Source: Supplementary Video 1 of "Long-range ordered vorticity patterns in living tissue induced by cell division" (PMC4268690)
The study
The authors film confluent monolayers of human umbilical vein endothelial cells, without flow, by phase contrast microscopy and measure how the sheet moves around a dividing cell. Velocities come from particle image velocimetry on images taken 10 min apart.

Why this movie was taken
It shows one division beside averages over many aligned divisions (100 in the paper's figures; the number is not printed here). Four panels, left to right: one "isolated" division in phase contrast (no other division within 240 µm from 20 min before to 30 min after); average nuclei density (nuclei bright); average divergence of the velocity field (net local outflow or inflow, per min); average vorticity (local rotation, per min). In the paper's vorticity figure red is clockwise and blue counterclockwise; no colour bar is visible here. The two right panels are blank in the first frame. The division site is centred and frames are rotated so the daughters initially separate horizontally. Time 0 is the first image after cytokinesis; the printed clock runs from -75 to 25 min in the frames seen. Scale bar 50 µm.

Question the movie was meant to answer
How, if at all, do nuclear positions, divergence and vorticity in the monolayer change over time around a division?

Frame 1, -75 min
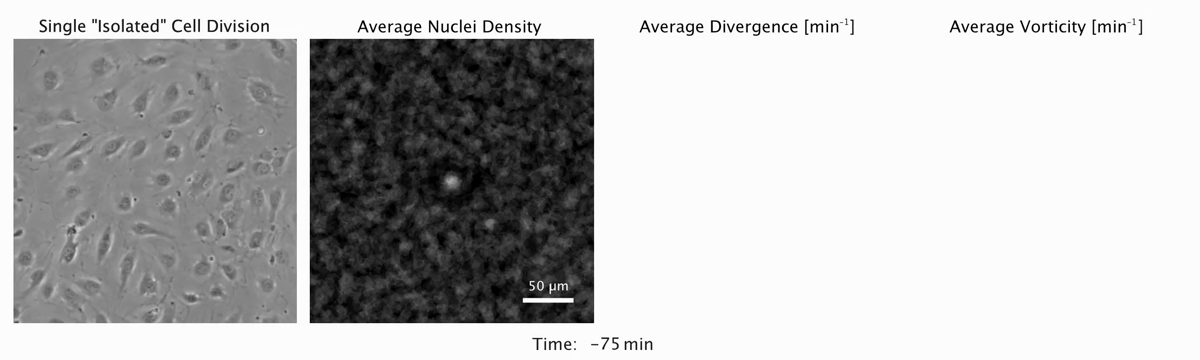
A human umbilical vein endothelial monolayer is a living sheet of thin, spread cells, coupled by VE-cadherin junctions and anchored to the substrate through integrins. Actomyosin in each cell pulls on both, so even a confluent sheet keeps flowing, and one cell's shape change can push or pull its neighbours. Division is a strong local disturbance: a mitotic cell typically rounds up, its spindle sets an axis, and the cytokinetic ring splits it into daughters that respread. The experiment asks how far that disturbance reaches: divergence would report material drawn in or pushed out, and vorticity would report local swirling.

At 75 min before the end of cytokinesis, the sheet looks like an interphase monolayer. Cells around the future division site are flat, with oval nuclei of mixed orientation and no obvious rounded mitotic cell at the centre. In the average, the mother nucleus forms one compact central peak, so mothers already sit close to where they will divide. The dark zone around it probably reflects each mother's own cytoplasm keeping neighbouring nuclei at a distance. It is already longer along the coming division axis (about 36 µm out from the centre) than across it (about 24 µm), so mothers are probably elongated along the axis on which they will divide. In other cultured cells the spindle likewise tends to follow the interphase long axis (PMC7521479). Farther out, nuclei show no clear order. The flow maps are still blank, which means no measurement is shown, not that the sheet is still.

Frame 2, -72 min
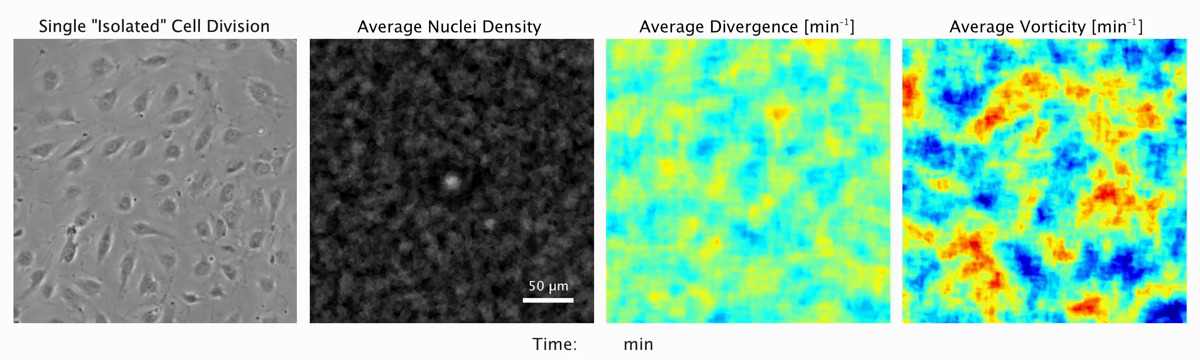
The sheet is still in its pre-division state. The newly shown flow maps give a baseline for its background motion and do not mark the start of a response. Endothelial cells coupled by junctions tend to drag one another along, so small groups turn together; consistent with this, clockwise and counterclockwise patches, very roughly one to two cell spacings across, are scattered over the vorticity map. They show no symmetry about the future division site or axis, so they are probably uncoordinated swirls that averaging has not fully cancelled.

Divergence is also patchy, with no distinct sink or source at the mother. On average, she is not yet detectably drawing the sheet in or pushing it out. Without colour bars, the strengths of the two kinds of motion cannot be compared. The mother's nuclear peak is essentially unchanged, and the example cells remain flat, with no obvious mitotic rounding.

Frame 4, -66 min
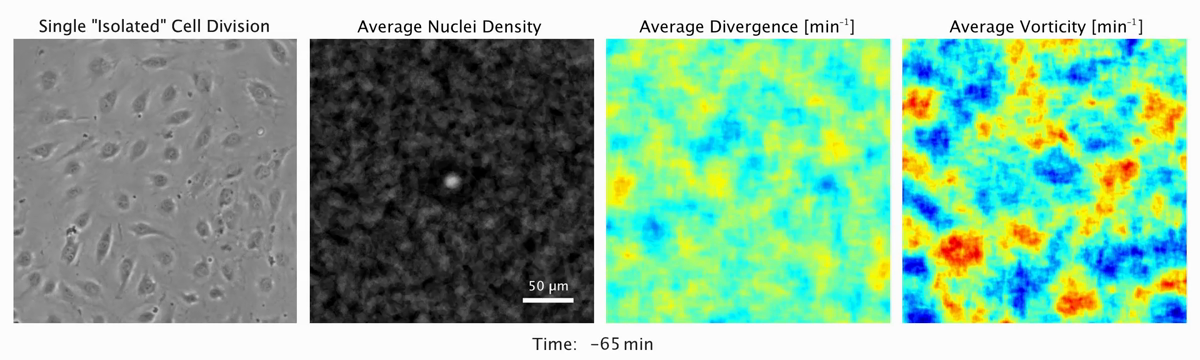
The sheet keeps up its ordinary background motion, still with no sign that the mother is organising it. Some clockwise and counterclockwise patches stay in roughly the same places far from her, especially in the lower part of the vorticity map, while others shrink, shift or appear. That partial persistence suggests that some of the averaged rotation is real cell movement outlasting one 10-min measurement step, as expected if neighbours coupled by junctions crawl and drag one another along. The divergence patches carry over to a similar partial degree, so they too probably include real local spreading and contraction besides measurement noise. Neither map has gained a central feature or symmetry about the future division axis.

The mothers' nuclei still form one compact peak within a nucleus-poor zone. In the example, cells have drifted only slightly and stay flat, with no clear rounding at the centre, so mitotic shape change is not yet evident.

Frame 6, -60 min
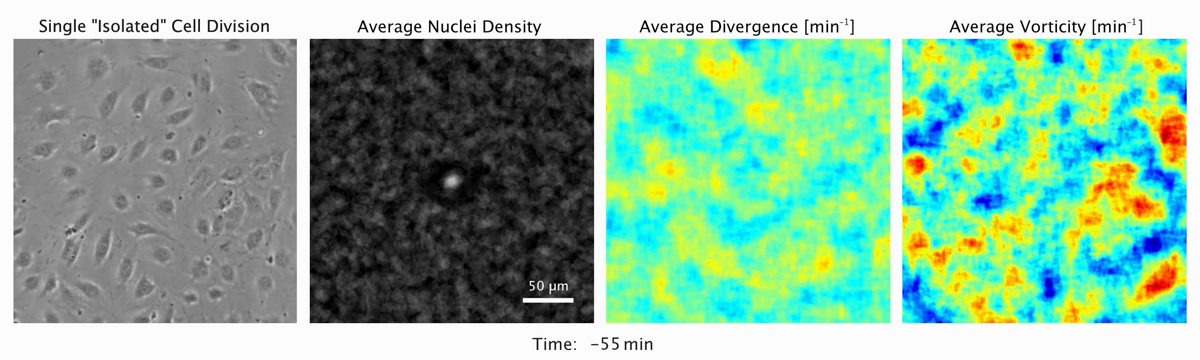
By the printed -55 min, the sheet is still moving without any organisation around the mother. The strong clockwise patch far below her on one side has largely gone, while a clockwise region to the other side of her remains and has broadened. Overall, about as much of the rotation pattern carries over as in the previous step, so the background swirls outlast a single 10-min measurement even though individual patches come and go. This partial turnover is expected if endothelial cells keep changing direction as protrusions and junctional pulls shift, with averaging leaving a random residue.

The broad clockwise region has no mirror-image partners about the division axis, so it is probably background motion rather than a division-driven pattern. Divergence has also partly reshuffled and is near neutral at the mother, so there is no clear inflow that would suggest rounding. Her nuclear peak and surrounding gap are essentially unchanged. In the example, the central cells remain flat, with only small nuclear shifts, so mitotic rounding is still not evident.

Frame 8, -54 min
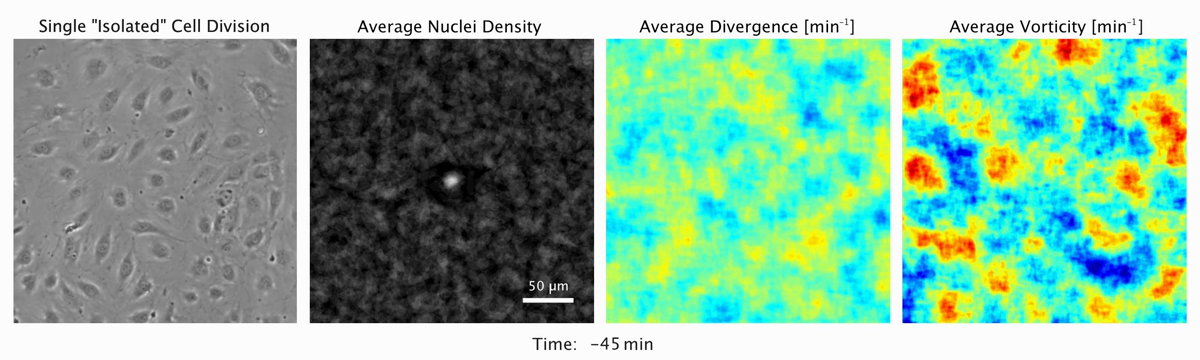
By the printed -45 min, the sheet is still rearranging its own background motion, with no pattern centred on the mother. The broad clockwise region beside her has broken up, leaving a smaller patch, while a counterclockwise region has strengthened and spread below it. This supports reading that region as transient background, probably from neighbours changing their direction of crawling and pulling. A few patches near the margins persist, so turnover is incomplete. None of the new patches forms a balanced set about the division axis.

Divergence has partly reshuffled too and stays close to neutral at the mother, so she is not measurably drawing the sheet inward. Her nuclear peak remains single and compact. The nucleus-poor gap keeps its elongation along the future division axis, about 34 µm from the centre against 24 µm across, so the mothers' interphase stretch is steady and precedes any rounding. In the example, central cells shift only a little and remain flat.

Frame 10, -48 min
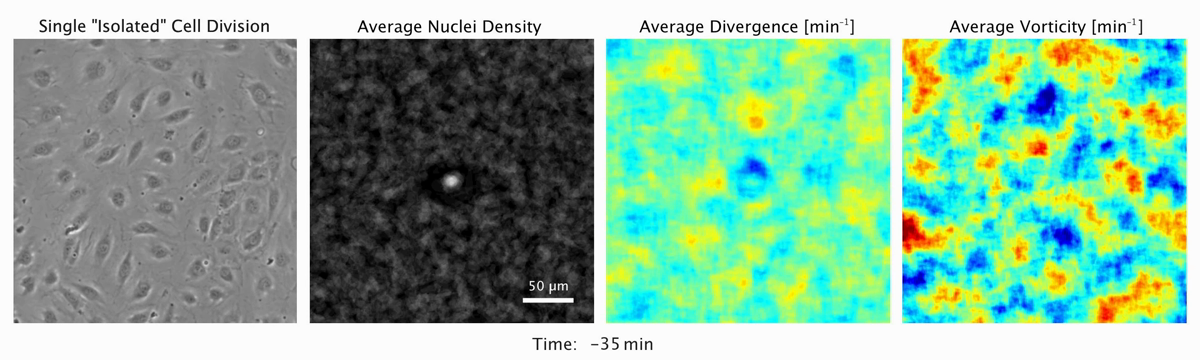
By the printed -35 min, mothers are probably starting to draw in their edges. For the first time, divergence has a compact feature almost at the division site: a patch about one cell wide, strongest about 15 µm to one side of the centre, with a somewhat weaker spot of opposite sign roughly 60 µm away on the same side. No colour bar is shown, but inflow is the likely reading. At mitotic entry adherent cells take apart their focal adhesions (PMC9106588) and build cortical actomyosin tension, so a retracting mother could pull junction-coupled neighbours inward. Changes in her phase texture could also bias this velocity estimate.

The outer spot has no partner across the division axis, so it may be background. Vorticity shows no clear symmetry about the mother, so any early pull has not visibly organised swirling around her. Her nuclear peak stays single, and the gap around it is still longer along the axis than across, so mothers begin to retract from an elongated shape. The central cells in the example still look flat, so rounding itself is not yet visible there.

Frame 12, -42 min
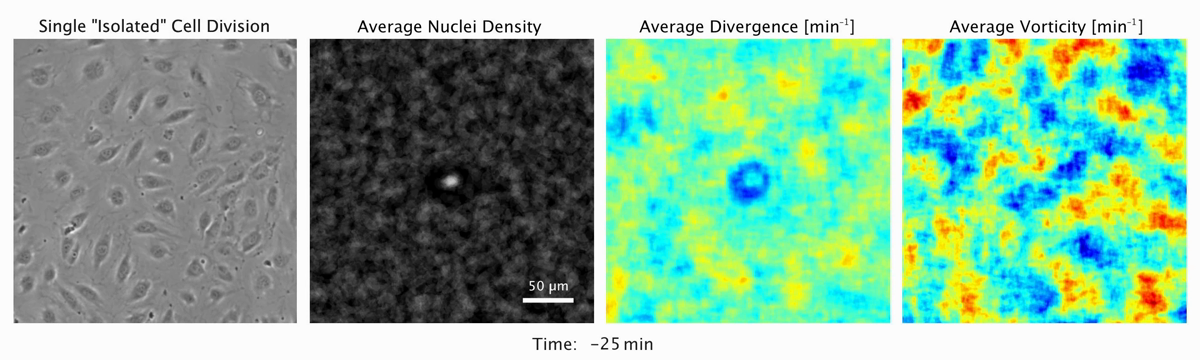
Mothers are now, on average, drawing in their margins from all sides. By the printed -25 min, the lopsided divergence patch has become an almost complete ring centred on the division site, roughly 40 µm across, with a weaker middle. This is what mitotic retraction should produce, reading the ring as inflow: the thin periphery converges toward a cell body that itself compacts less. Loss of focal adhesions together with cortical actomyosin tension probably drives it, although changing phase texture could contribute.

The example mother shows the same step directly. In her image from -30 min she is no longer flat: her body has drawn in to a lens about 37 µm long and 14 µm wide, edged by a faint bright rim, with one tapering tail and a nucleus still visible. Her long axis already lies along the future division axis.

No clear zone of outflow surrounds the ring, so any stretching of neighbours is weak or spread out. The outer spot has vanished, supporting its reading as background. Close to the mother, vorticity has a faint four-part alternation with the signs of inflow across the axis and outflow along it, but barely above background. Her average nuclear peak stays single.

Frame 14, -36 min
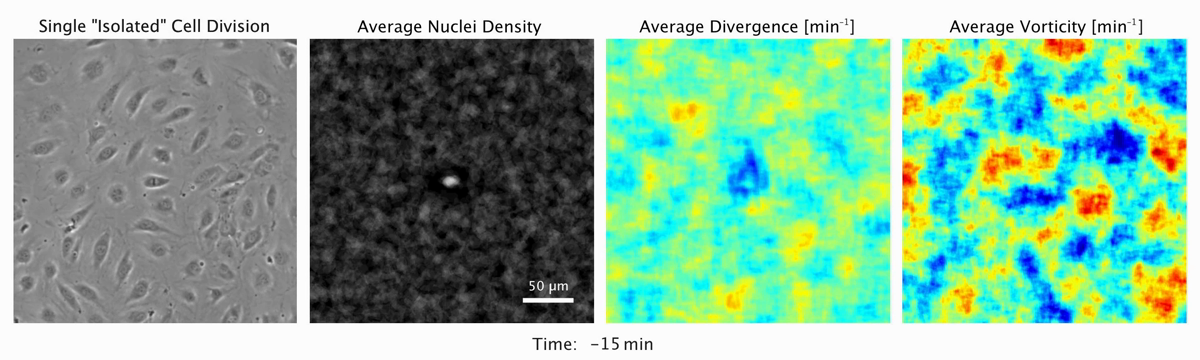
The example mother is now in mitosis and has probably reached metaphase. Her central body has shortened to a compact lens about 24 µm long with bright edges, crossed by a dark bar that fits condensed chromosomes aligned at the spindle equator. The bar lies across her long axis, so the spindle already points along the future division axis. She remains elongated rather than fully spherical.

On average, mothers' inward pull continues at nearly its earlier strength, about nine-tenths of the previous map's net inflow. Only its shape has changed: the divergence ring has become a lopsided patch stretched across the division axis, so narrowing from the flanks now makes up more of the retraction. The nuclear peak is still single, so separation has not begun.

Vorticity now shows a rough alternation of four patches near the mother, with signs that would fit inflow across the axis and outflow along it. They are unequal and off-centre, and comparably strong patches lie farther away, so this could be chance.

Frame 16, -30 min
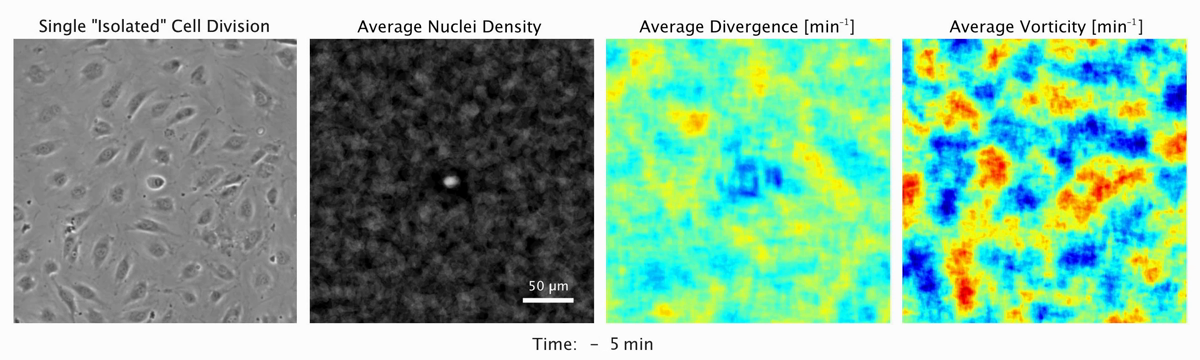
The example mother has now rounded up. By the image taken at the printed -10 min, her lens-shaped body had become a compact, near-spherical cell about 19 µm across with a bright phase halo, meaning she is much thicker. Cortical actomyosin tension and internal pressure probably drive this after her adhesions have loosened. The dark chromosome mass still looks single and bar-like, so anaphase is not yet evident.

On average, net inflow at the mother is barely weaker than before, but it has broken into a small ring plus a strong patch about 27 µm to one side along the division axis. Since this map, at the printed -5 min, probably spans -10 to 0 min, late rounding may be mixed with spindle elongation and furrowing, whose opposing motions could partly cancel. The mother's nuclear peak is still single.

In the vorticity map, the alternating signs partly survive, but the clockwise patch on one side now straddles the axis. A division-driven vortex pattern therefore remains unproven.

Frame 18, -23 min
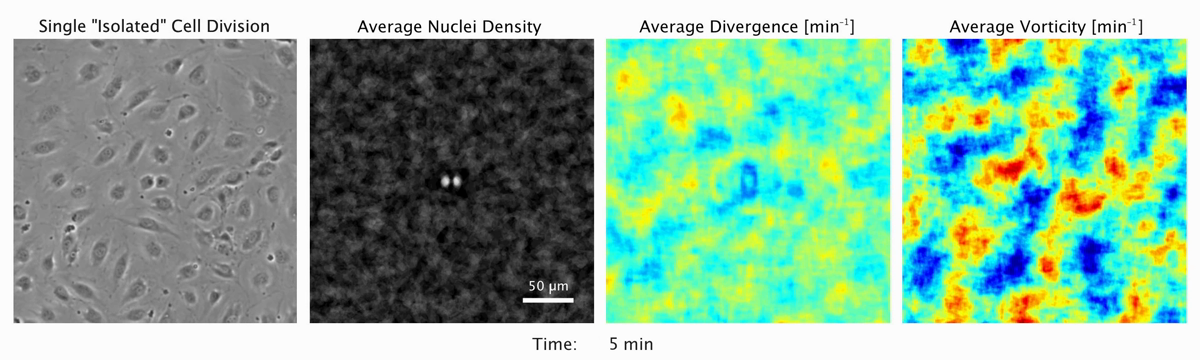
The mother has divided: within one 10-min imaging step, anaphase and cytokinesis have turned her into two small, still rounded daughters lying side by side, each with a dark, compact core that is probably still condensed chromatin. In the average, the single nuclear peak has split into two, about 11 µm apart. This spindle-driven separation is too fast for ordinary crawling.

The following map, probably spanning 0 to 10 min, shows weaker inflow confined to a narrow loop stretched across the division axis, with a faint arc of opposite sign outside one daughter. Continued narrowing at the cleavage plane while daughters begin pushing outward would fit, but rapidly changing phase texture could also contribute.

Four alternating vorticity patches now surround the site, with the clockwise and counterclockwise signs expected if material moves outward along the axis. They are unequal, and single patches farther away are similarly strong, but almost no other place in the map is ringed by so strong an arrangement of this kind. The daughters are therefore probably driving paired swirls in the coupled sheet within about 50 µm.

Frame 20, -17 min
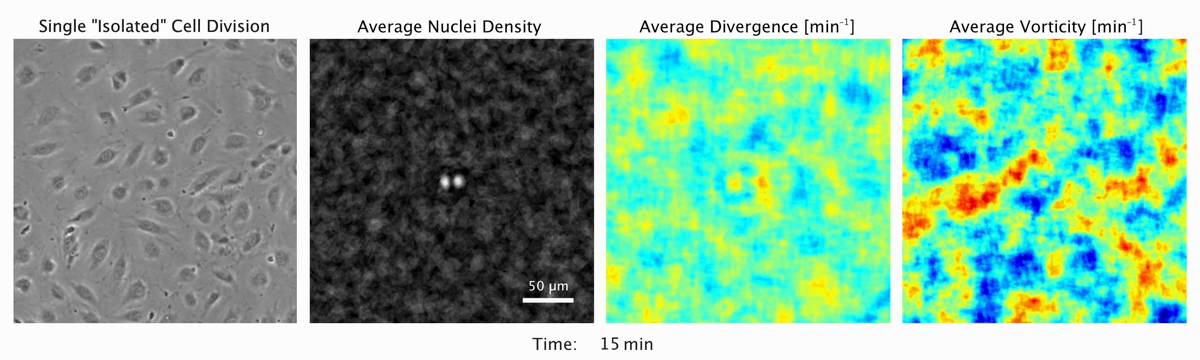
The daughters are now respreading. By the image taken at the printed 10 min, the example pair have lost their bright halos and dark, compact cores and become thin, low-contrast cells with small, pale nuclei, which fits chromatin decondensing as integrin adhesions and protrusions rebuild. On average, the two nuclear peaks are larger and rounder but only slightly farther apart (about 13 to 14 µm), so the fast, spindle-driven separation has slowed.

The central divergence has reversed sign, replacing the loop with two patches roughly 28 µm apart, one on each daughter's side. Read as outflow, these fit each daughter pushing its margin outward. The reversal supports my earlier reading of the mitotic ring as inflow, although flattening also changes the phase texture that the velocity estimate tracks.

Vorticity keeps the clockwise and counterclockwise pair expected for outward motion beside one daughter, but the pair beside the other is faint. A lasting four-vortex pattern is therefore still unproven.

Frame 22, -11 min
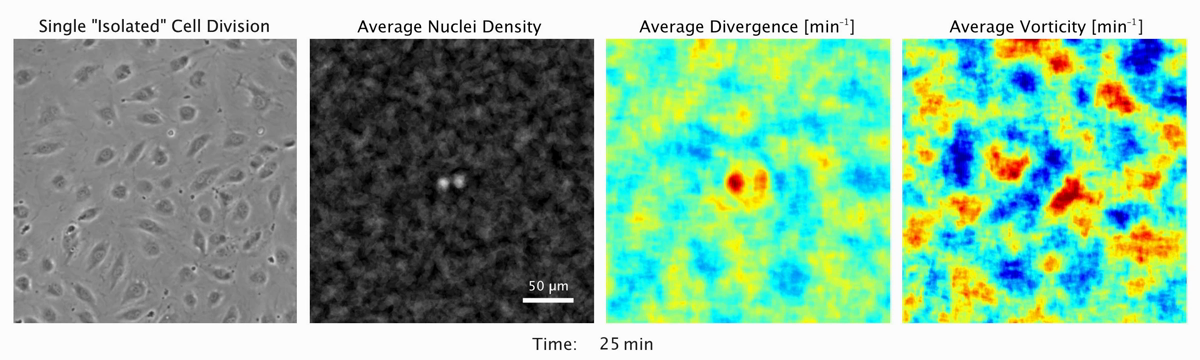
The daughters are now respreading vigorously, pushing the sheet outward with two peaks along the division axis. The two weak outflow patches have become much stronger peaks about 25 µm apart, joined by a ring roughly 45 µm across, which fits newly adhering margins protruding all round the pair. Their nuclei have drifted only slightly farther apart, to about 16 µm on average, and the peaks are dimmer, probably because daughter positions now vary more between divisions. In the example, both daughters are thin and pale, with nuclei somewhat farther apart.

Four vorticity patches now flank the site diagonally, with signs matching outward motion of both daughters and return flow through neighbours coupled to them. The same signs appeared in the first map after division, and very few other places in this map carry so strong a set, so chance is now an unlikely explanation. Equally strong single patches far away, and the inequality between daughters' outflow peaks, show that background motion still contributes. No complete inflow ring surrounds the pair, so neighbours' compression is probably spread out.

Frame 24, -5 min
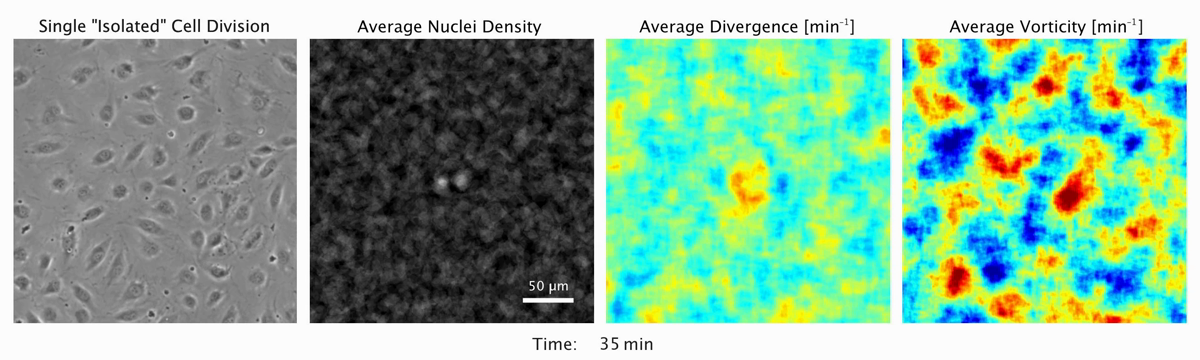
The daughters are still spreading, and their outward push has lost its two-sided form more than its overall strength. The two strong outflow peaks have given way to a single, irregular patch about one cell wide whose local maximum is lower, yet net outflow over that area is still about nine-tenths of the previous map's. Margins are therefore probably advancing all round the pair without the strong push along the axis. Spreading that varies in timing and direction between divisions would also flatten the peaks.

The nuclear peaks have moved slightly farther apart, to about 19 µm, and have dimmed further, and one has become broader, so the daughters' positions are diverging slowly and less uniformly. In the example, two small daughter bodies remain side by side near the division site, and one has extended a tapering process.

The two clockwise patches on opposite diagonals persist, but their counterclockwise partners have weakened or shifted below the pair. The paired swirls therefore persist unevenly and slightly weaker. The clockwise patches could include background rotation, since distant patches are similarly strong.

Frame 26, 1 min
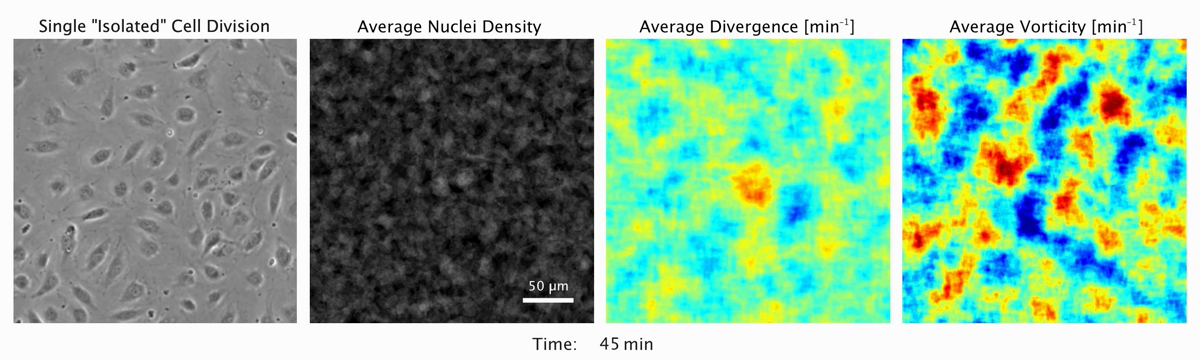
By the printed 45 min, the daughters are still spreading, with an outward push as large overall as at the two-sided stage but no clear two-sided pattern. Outflow now sits in one compact patch about 35 µm across. Spreading has therefore been sustained for about 20 min while its direction has become less tied to the division axis. An inflow spot roughly 55 µm to one side could mark a compressed neighbour, but it has no partner beyond the other daughter and may be background.

The two nuclear peaks are slightly farther apart, about 22 µm, and have faded again, though they still rise above the surrounding nuclei. They have dimmed step by step since shortly after division while the surrounding nuclear texture has stayed the same, which fits daughters wandering along different paths. In the example, the two small nuclei are about 26 µm apart.

One clockwise patch persists and one counterclockwise patch has strengthened, while the opposite clockwise patch has shrunk. The set as a whole keeps the signs expected for outward motion along the axis, so some division-driven rotation probably remains, although single distant swirls are as strong.

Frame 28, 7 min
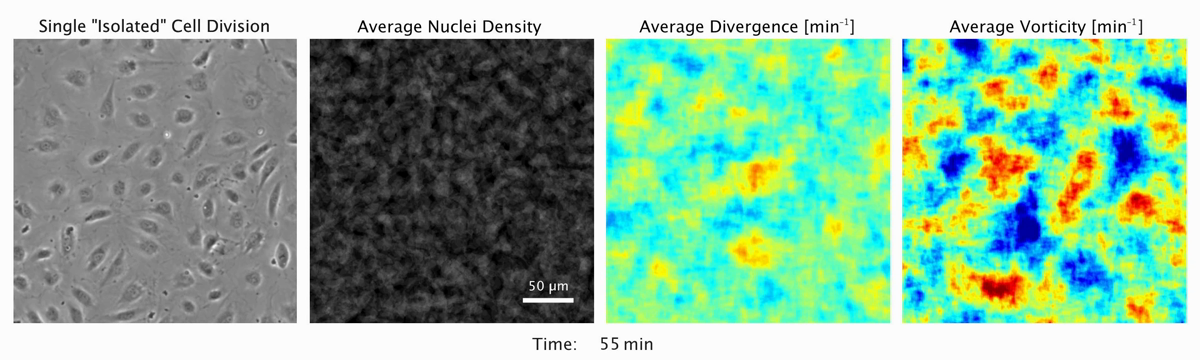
The daughters are still pushing outward, but less strongly, and their positions are now too varied to make sharp average peaks. By the printed 55 min, central outflow is about two-thirds of its earlier level and still above background. A similar patch lies about 70 µm away across the division axis, so single patches of this strength also arise elsewhere. The inflow spot beside the site has gone, as expected of transient motion.

In the average, the two nuclear peaks have blurred into a faint excess of nuclei 5 to 20 µm from the centre, mainly along the division axis, as expected when daughters crawl along different paths. In the example, both daughters can still be followed as small, flat cells with nuclei about 34 µm apart.

One clockwise and one counterclockwise patch persist beside one daughter's side, so some coupled rotation lingers. On the other side, a clockwise band now straddles the axis, weakening the four-vortex pattern.

Another cell, about 145 µm from the site, has become a bright-edged lens with a dark bar, so it has probably entered mitosis too.

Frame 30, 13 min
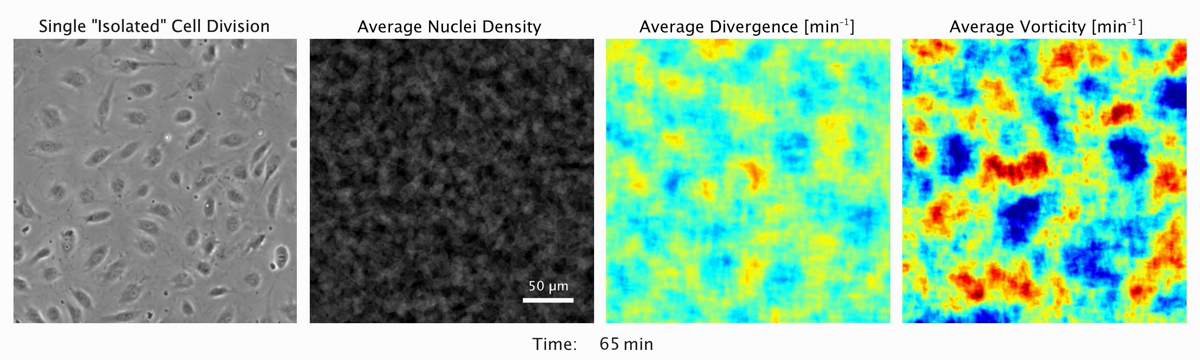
The daughters' outward push is declining but has not yet disappeared. By the printed 65 min, central outflow has fallen to about half its strongest level, yet the division site still holds the strongest outflow spot nearby. The patch across the axis has shifted and weakened, as expected of brief spreading elsewhere. The average nuclei show no distinct daughter peaks, only a faint excess along the axis, so daughters' positions are now hard to predict. The example's two daughters remain recognisable, about 34 µm apart.

Rotation also persists on one side: a clockwise patch and a counterclockwise one still flank the axis, with signs fitting flow away from the site. The clockwise band on the other side has dissolved, leaving no matching pair. Coupled neighbours may still be moving with one daughter, but comparable distant patches allow a background explanation.

The other mitotic cell, roughly 145 µm from the site, now contains two parallel dark bars across its long axis, probably chromosome sets separating in anaphase. It falls within 240 µm but after the 30-min isolation window, so later motion in this example need not come from the first division alone.

